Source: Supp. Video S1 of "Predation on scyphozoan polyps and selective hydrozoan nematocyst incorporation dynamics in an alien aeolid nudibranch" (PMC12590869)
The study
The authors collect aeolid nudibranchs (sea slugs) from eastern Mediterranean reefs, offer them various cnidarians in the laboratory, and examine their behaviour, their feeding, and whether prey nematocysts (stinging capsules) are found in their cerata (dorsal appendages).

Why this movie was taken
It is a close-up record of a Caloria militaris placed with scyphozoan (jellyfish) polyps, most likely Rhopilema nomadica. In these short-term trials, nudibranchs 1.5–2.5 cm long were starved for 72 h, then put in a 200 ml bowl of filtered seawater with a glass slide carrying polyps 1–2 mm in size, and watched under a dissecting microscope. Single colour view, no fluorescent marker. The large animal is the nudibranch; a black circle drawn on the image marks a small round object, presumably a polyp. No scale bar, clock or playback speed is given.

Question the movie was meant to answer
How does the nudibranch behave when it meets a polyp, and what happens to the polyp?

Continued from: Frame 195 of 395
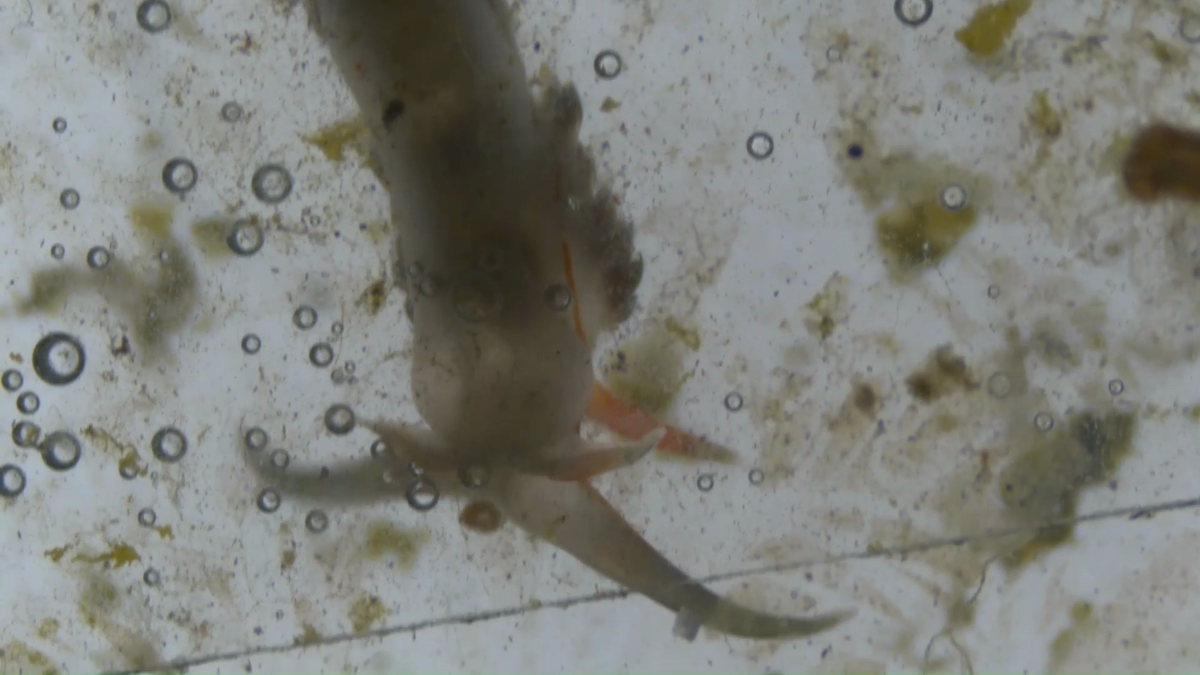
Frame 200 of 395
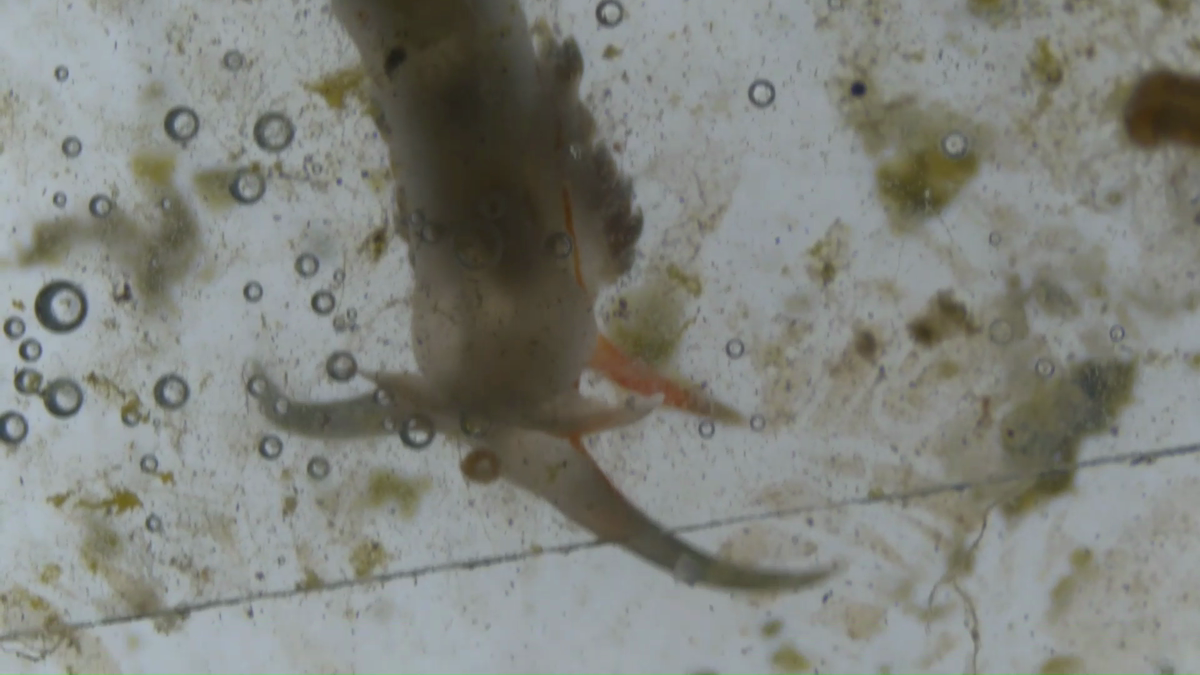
The nudibranch holds its head against the polyp instead of pressing the attack or retreating. Once the shift of the whole field is discounted, the trunk stays almost still on the glass. The foot corner and rhinophore on one side ease slightly forward, so the animal is probably keeping its foothold while making small muscular adjustments of the head.

The swept-back tentacle first straightens its tip farther toward the trunk, then draws it in a little; the other stays spread and curved. With no sharp recoil, there is no sign of a strong sting response.

The polyp, which had nearly rounded up, becomes lopsided and flatter again as the head settles against it, then starts to round up late in the interval. A second, weaker change at the moment of closeness suggests that it bends or contracts when touched, although the overlapping head edge makes its outline less certain. It still keeps its full width. Lip contact or tasting could be hidden, but no feeding movement or tissue loss is visible.

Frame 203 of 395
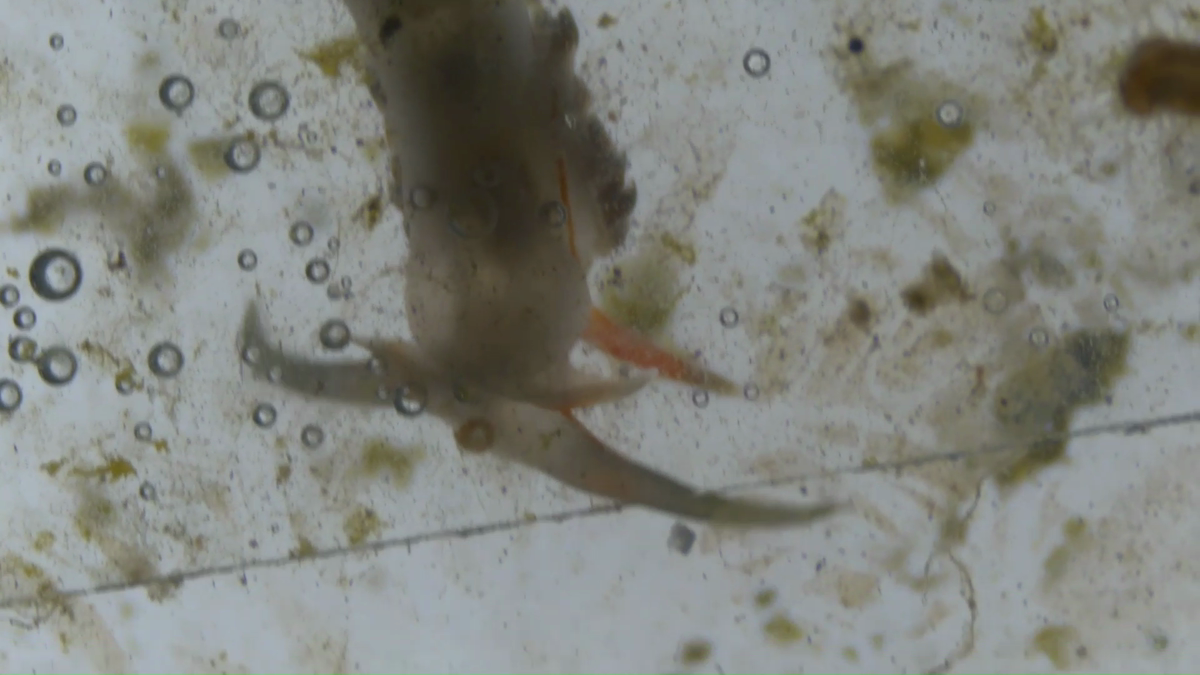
The nudibranch renews its approach from the stationary hold, easing the front of its head farther over the polyp while both oral tentacles swing back together. Once the drift of the whole field is discounted, the trunk and exposed rhinophore barely move, so the advance probably comes from small muscular extension or bending of the head rather than crawling.

The tentacles sweep most in the last step: one hooks its tip more strongly toward the trunk, and the other clears a particle it had overlapped. Both stay long, so muscle bending their bases is likelier than a defensive recoil. Acting as a pair, unlike the earlier alternating sweeps, they may be clearing the way for the mouth, though this could still be close inspection.

The polyp stays attached and round. Its centre looks duller, probably because more head tissue overlies it. Lip contact is increasingly plausible, but no mouth opening, bite or tissue loss is visible.

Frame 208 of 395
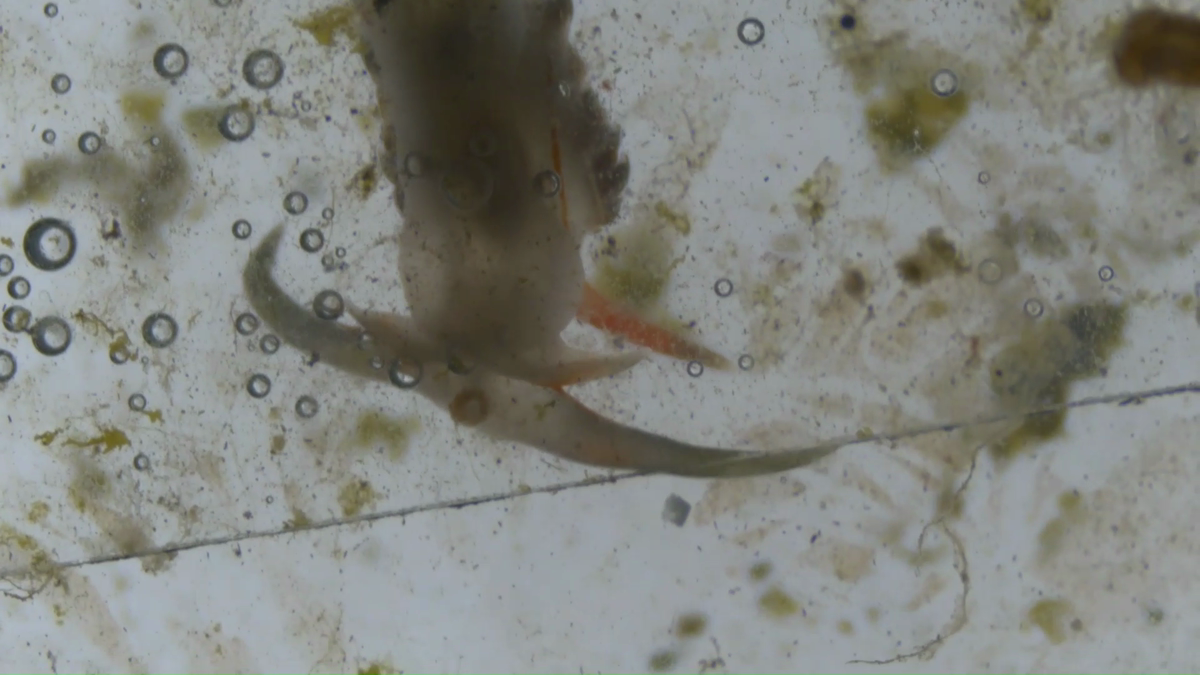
The nudibranch holds its head over the polyp and keeps opening its oral tentacles backward, without biting or retreating. Once the drift of the field is discounted, the trunk and exposed rhinophore stay almost in place and the foot corner eases forward only slightly, so the foot is probably gripping while the tentacle muscles do the work.

The tentacle with the hooked tip moves most: its outer half rises toward the trunk and the sharp hook opens into a broad, smooth curve. The bend is now spread along the shaft, so it probably comes from longitudinal muscle shortening along the trunk-facing side rather than just near the tip. The other tentacle swings back less and stays long. Most of this shows in one step, although the image sharpens then, so the true speed is uncertain.

This continued spreading fits clearing the way for the mouth, but also turning or searching. The polyp stays attached and round, with no visible tissue loss; hidden lip contact remains possible.

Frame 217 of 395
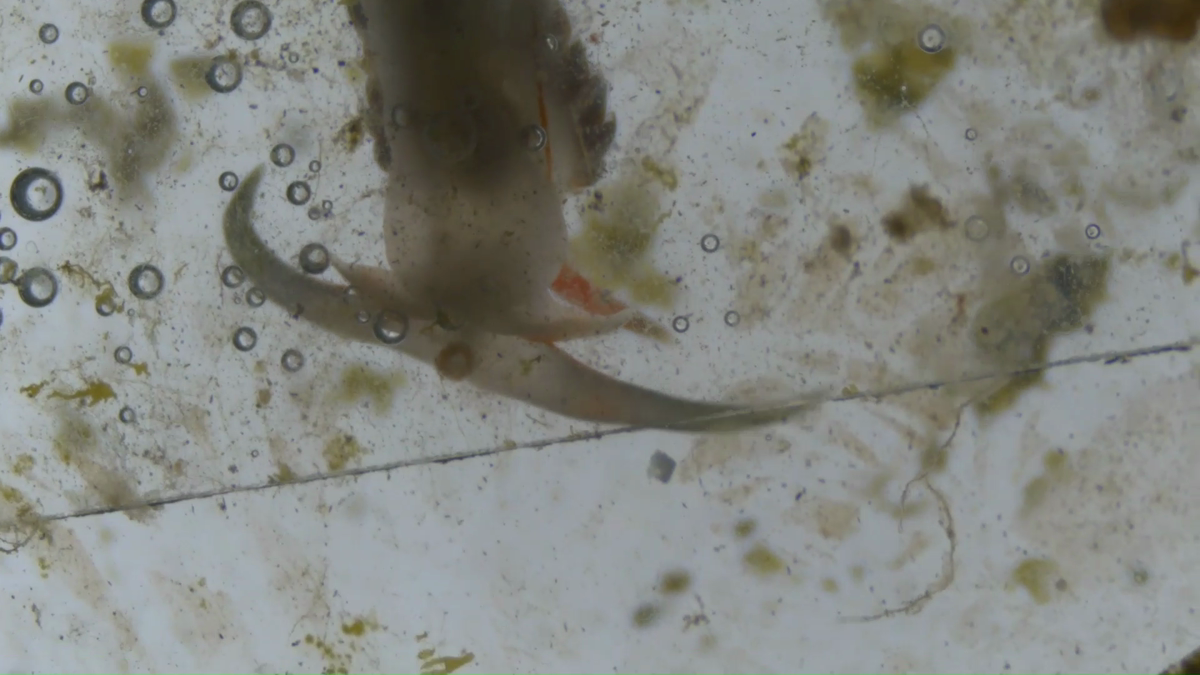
The nudibranch keeps its head over the polyp and shifts its sampling to a rhinophore, the odour-sensing tentacle on top of the head. Relative to the glass, the exposed rhinophore swings progressively forward, with its tip moving in toward the head, until the foot corner hides its middle and only the base and pale tip show on either side. The foot corner itself stays put, so the rhinophore is probably being bent by muscle at its base rather than carried by a head turn. Its passing behind the foot corner again supports a view from below.

This could redirect odour sampling toward the prey, but routine scanning would look the same. The oral tentacles change little: the backward-curved one extends its tip slightly, so the spreading has nearly stopped and is being held. The trunk creeps forward at most slightly.

The polyp remains round and attached. Prolonged closeness without recoil suggests no strong sting response, and no bite is visible.

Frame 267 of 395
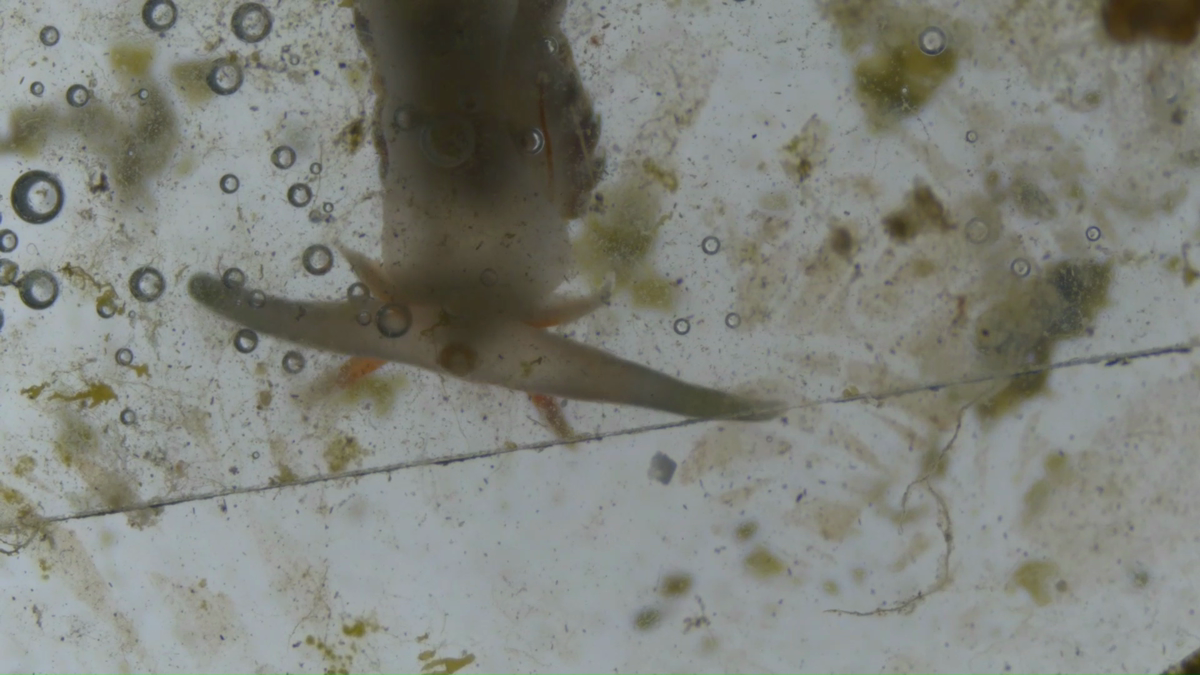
The nudibranch stays over the polyp and brings both rhinophores forward, so it is still investigating at close range. The previously exposed rhinophore continues its swing beneath the foot corner, and by the end both project beyond the oral tentacles. Both foot corners angle backward late in the interval. Muscles at the rhinophore bases could explain the swing, but with both moving as a pair, the head may also be pitching down, which would press the mouth toward the glass and polyp.

Meanwhile the oral tentacles curl and uncurl repeatedly before spreading nearly straight outward. These reversals look more like active sampling than the held posture I suggested earlier. The front of the head moves back and forth too: it eases off the polyp's far rim, pushes well beyond the polyp, then slides partly back, while the trunk advances only a little.

The polyp looks briefly smaller and uneven when the head first eases back, then round again. This could be another short contraction, though the overlapping head edge blurs its outline. It remains attached, its paler centre still visible. Tasting is plausible, but there is no visible bite, lasting tissue loss or strong sting recoil.

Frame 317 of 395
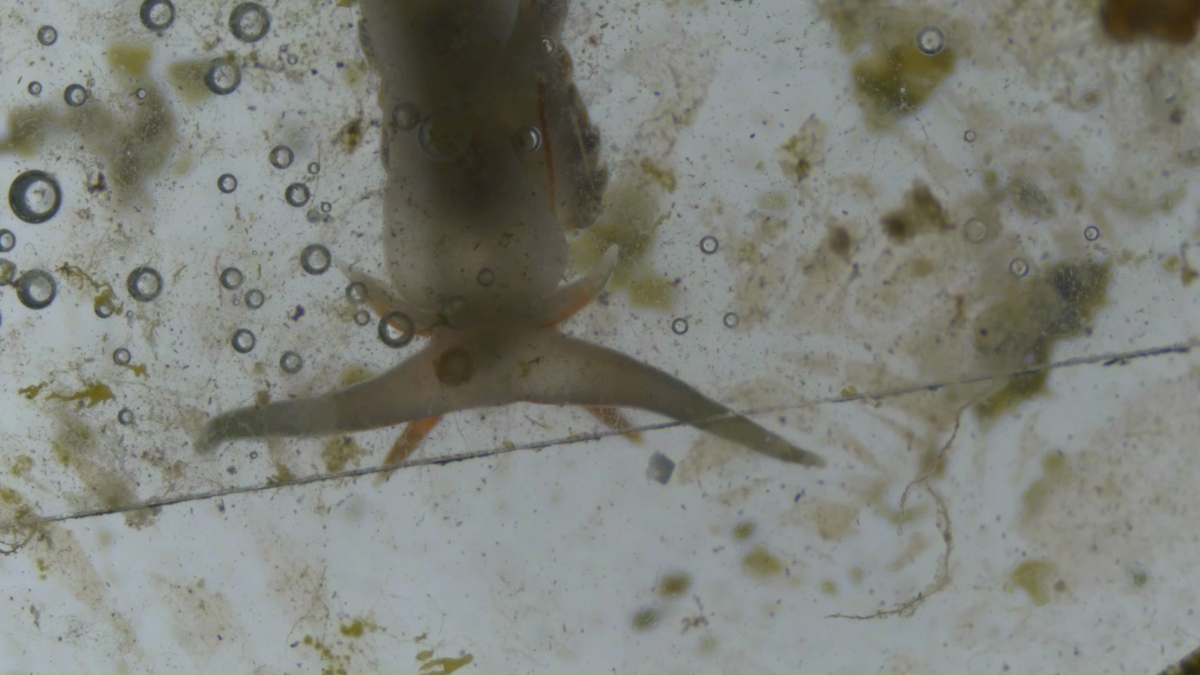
The nudibranch slides farther over the polyp and keeps searching instead of biting. The front of the head first eases back a little, baring part of the polyp's rim, then advances; by the end the polyp lies well behind the front edge, between the tentacle bases, close to where the mouth should be. The foot corners and the rounded front of the foot also move forward, mostly late, so crawling now adds to head extension.

The oral tentacles work independently: one swings forward, eases back, then goes forward again with a bent tip, while its partner makes one longer forward reach and holds it. This looks like sampling ahead, and weakens the idea that the tentacles spread to clear the mouth.

The polyp stays round and whole but shifts very slightly forward, as does a bubble beside the head. The advancing body probably nudges both, which supports real contact. There is still no visible bite, polyp contraction or sting recoil, so the animal may be tasting the polyp or simply crawling over it.

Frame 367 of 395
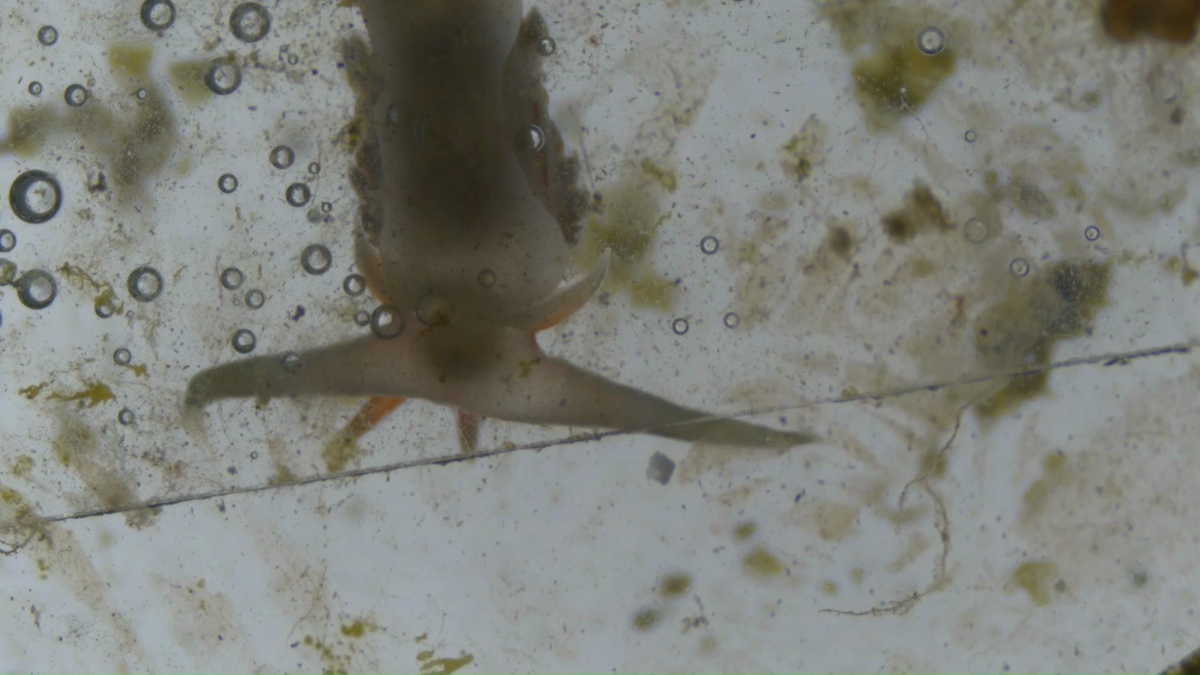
The nudibranch very probably seizes the polyp and tears it from the glass. The head first extends a little farther and a dark, thick mass, presumably the muscular mouthparts, builds up beside the polyp, which keeps its sharp rim and paler centre. Then within about five frames the centre darkens, the side nearest the head's midline disappears, a shrinking lump persists briefly at the opposite edge, and only a small speck is left in the polyp's footprint. The blurred dark mass now covers the rest of that place.

We look through the glass at the animal's underside, with the polyp between, so the head could not simply hide an attached polyp; fine debris around it stays visible. Loss from one side fits lips and jaws gripping the prey and drawing it inward. In other aeolids the mouthparts are pushed out to hold, bite or suck in polyps (PMC9670572), but jaws and radula are not visible here. The speck may be stalk residue or debris.

Both rhinophores project farthest forward around this change, then draw back, consistent with the head pitching down to bite and then lifting or pulling. More cerata show beside the trunk, perhaps from muscular effort, and the oral tentacles stay spread without a sting-like recoil. Swallowing is not shown.

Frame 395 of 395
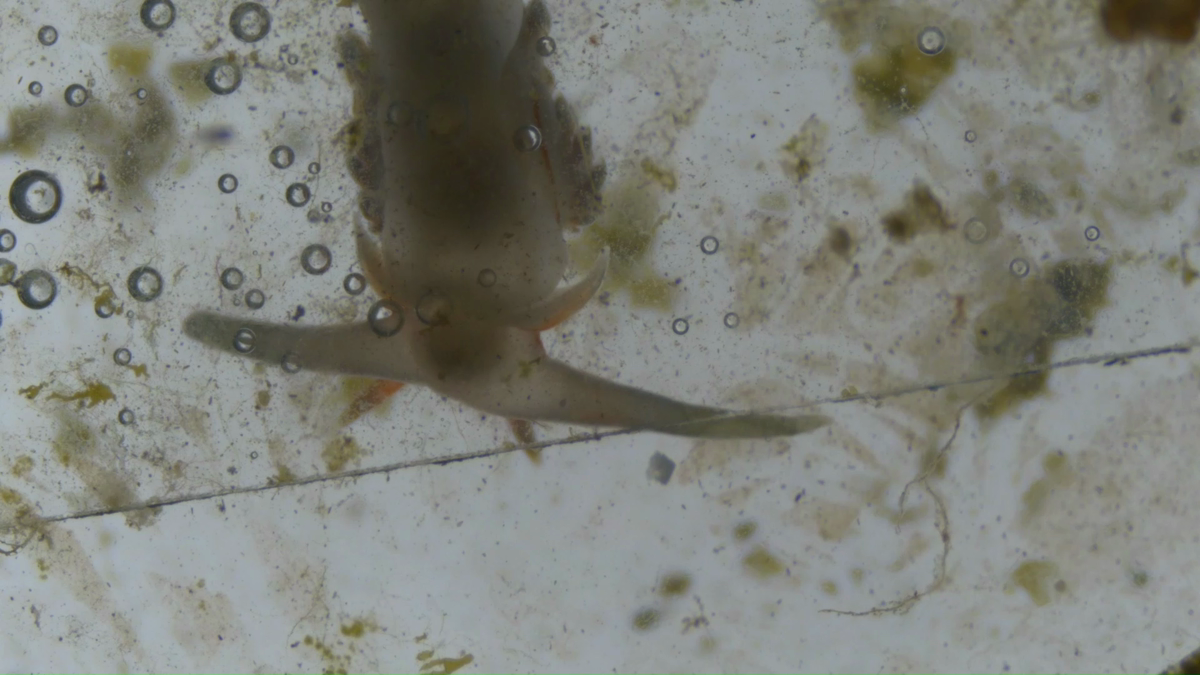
The nudibranch stays in place with its mouth region down and is probably holding or swallowing the polyp. The dark patch remains compact and slightly rounder near the head's midline. The polyp's sharp rim and paler centre never reappear, even though the front of the head eases back a little; only the small speck keeps its place on the glass. The polyp has therefore been lost from its attachment, not briefly disguised. Foot corners and trunk stay almost still, so the foot is probably keeping its grip. Jaws, radula and muscular mouthparts may be working unseen within the patch.

One rhinophore reaches forward again early, then draws back, while its partner slips under the head. This unequal movement suggests scanning or a slight head turn or roll, so rhinophore position is weaker evidence of biting than the polyp's disappearance. On that partner's side, the oral tentacle straightens its bent tip and sweeps toward the trunk; the other stays spread. Neither shows a sting-like recoil.

The movie ends with repeated inspection followed by very probable capture. Swallowing is not shown, and the head never moves off to reveal the whole site.

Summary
A starved *Caloria militaris* finds and handles stinging prey by combining chemical and touch sensing with muscular tentacles, a gripping, gliding foot and a mouth on its underside. With no clock, times are frame numbers. In frames 1–28 one oral tentacle probed the presumed polyp, recoiled, and returned to probable contact, then recoiled again from 29. The second tentacle overlapped the polyp at 90–91 and jerked away at 93, but crossed it again at 101–108 without recoil. That crossing revealed slender threads around the polyp, probably its tentacles. The body kept advancing, so withdrawal stayed local.

The head covered the polyp by 169 and pulled back by 189; as it left, at about 176, the polyp flattened. It had nearly rounded up by 194, flattened slightly as the head returned, and was round again by about 205. From then to 342 the animal stayed over it, sampling with tentacles and rhinophores and shifting slightly forward. Between 343 and 347 the polyp vanished from one side to the other beside a dark mass in the mouth region, which persisted to 395. This very probably marks capture, but jaws, radula and swallowing were never visible.

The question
The movie answers most of the question. The nudibranch inspects the polyp repeatedly, recoils locally at first (8, 29, 93), persists, and brings its mouth region over the prey (169, then 195–342) without whole-animal escape. The polyp stays recognisable through 342, then disappears within about five frames, leaving only a small speck. Because the polyp lies on the glass between the viewer and the animal's underside, mouthparts could not simply hide it there; it was very probably seized and pulled off. Whether it was swallowed whole, bitten up or later dropped is not shown, and nematocyst discharge or uptake cannot be judged.

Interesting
First, sharp withdrawals came early and involved both tentacles; later probable contacts, including the second tentacle's return (101–108), drew weaker responses. This could mean habituation, protective mucus or spent nematocysts. Confidence is moderate for the pattern and low for the cause. Repeated contacts with fresh, nematocyst-depleted and inert targets, filmed from the side, would help separate these.

Second, the polyp lost about a third of its length along the head-to-prey line just as the head withdrew (175–182), then recovered within some twelve frames, with a weaker repeat at 195–199. Its width stayed constant and nearby bubbles stayed round, so the change is probably real. It could be bending toward the head, being pulled, or defensive contraction. Confidence is high for the shape change and low for its cause. Side-view filming of polyps touched with a clean probe or nudibranch mucus would test it.

Third, the head lingered over the polyp for well over a hundred frames (195–342) before probable seizure, then took it in about five. The nudibranch may need prolonged tasting, or time to disarm or position over an extended polyp. Confidence is high for the delay and low for the reason. Timing attacks on expanded and contracted polyps, then checking the glass and gut, would test this.

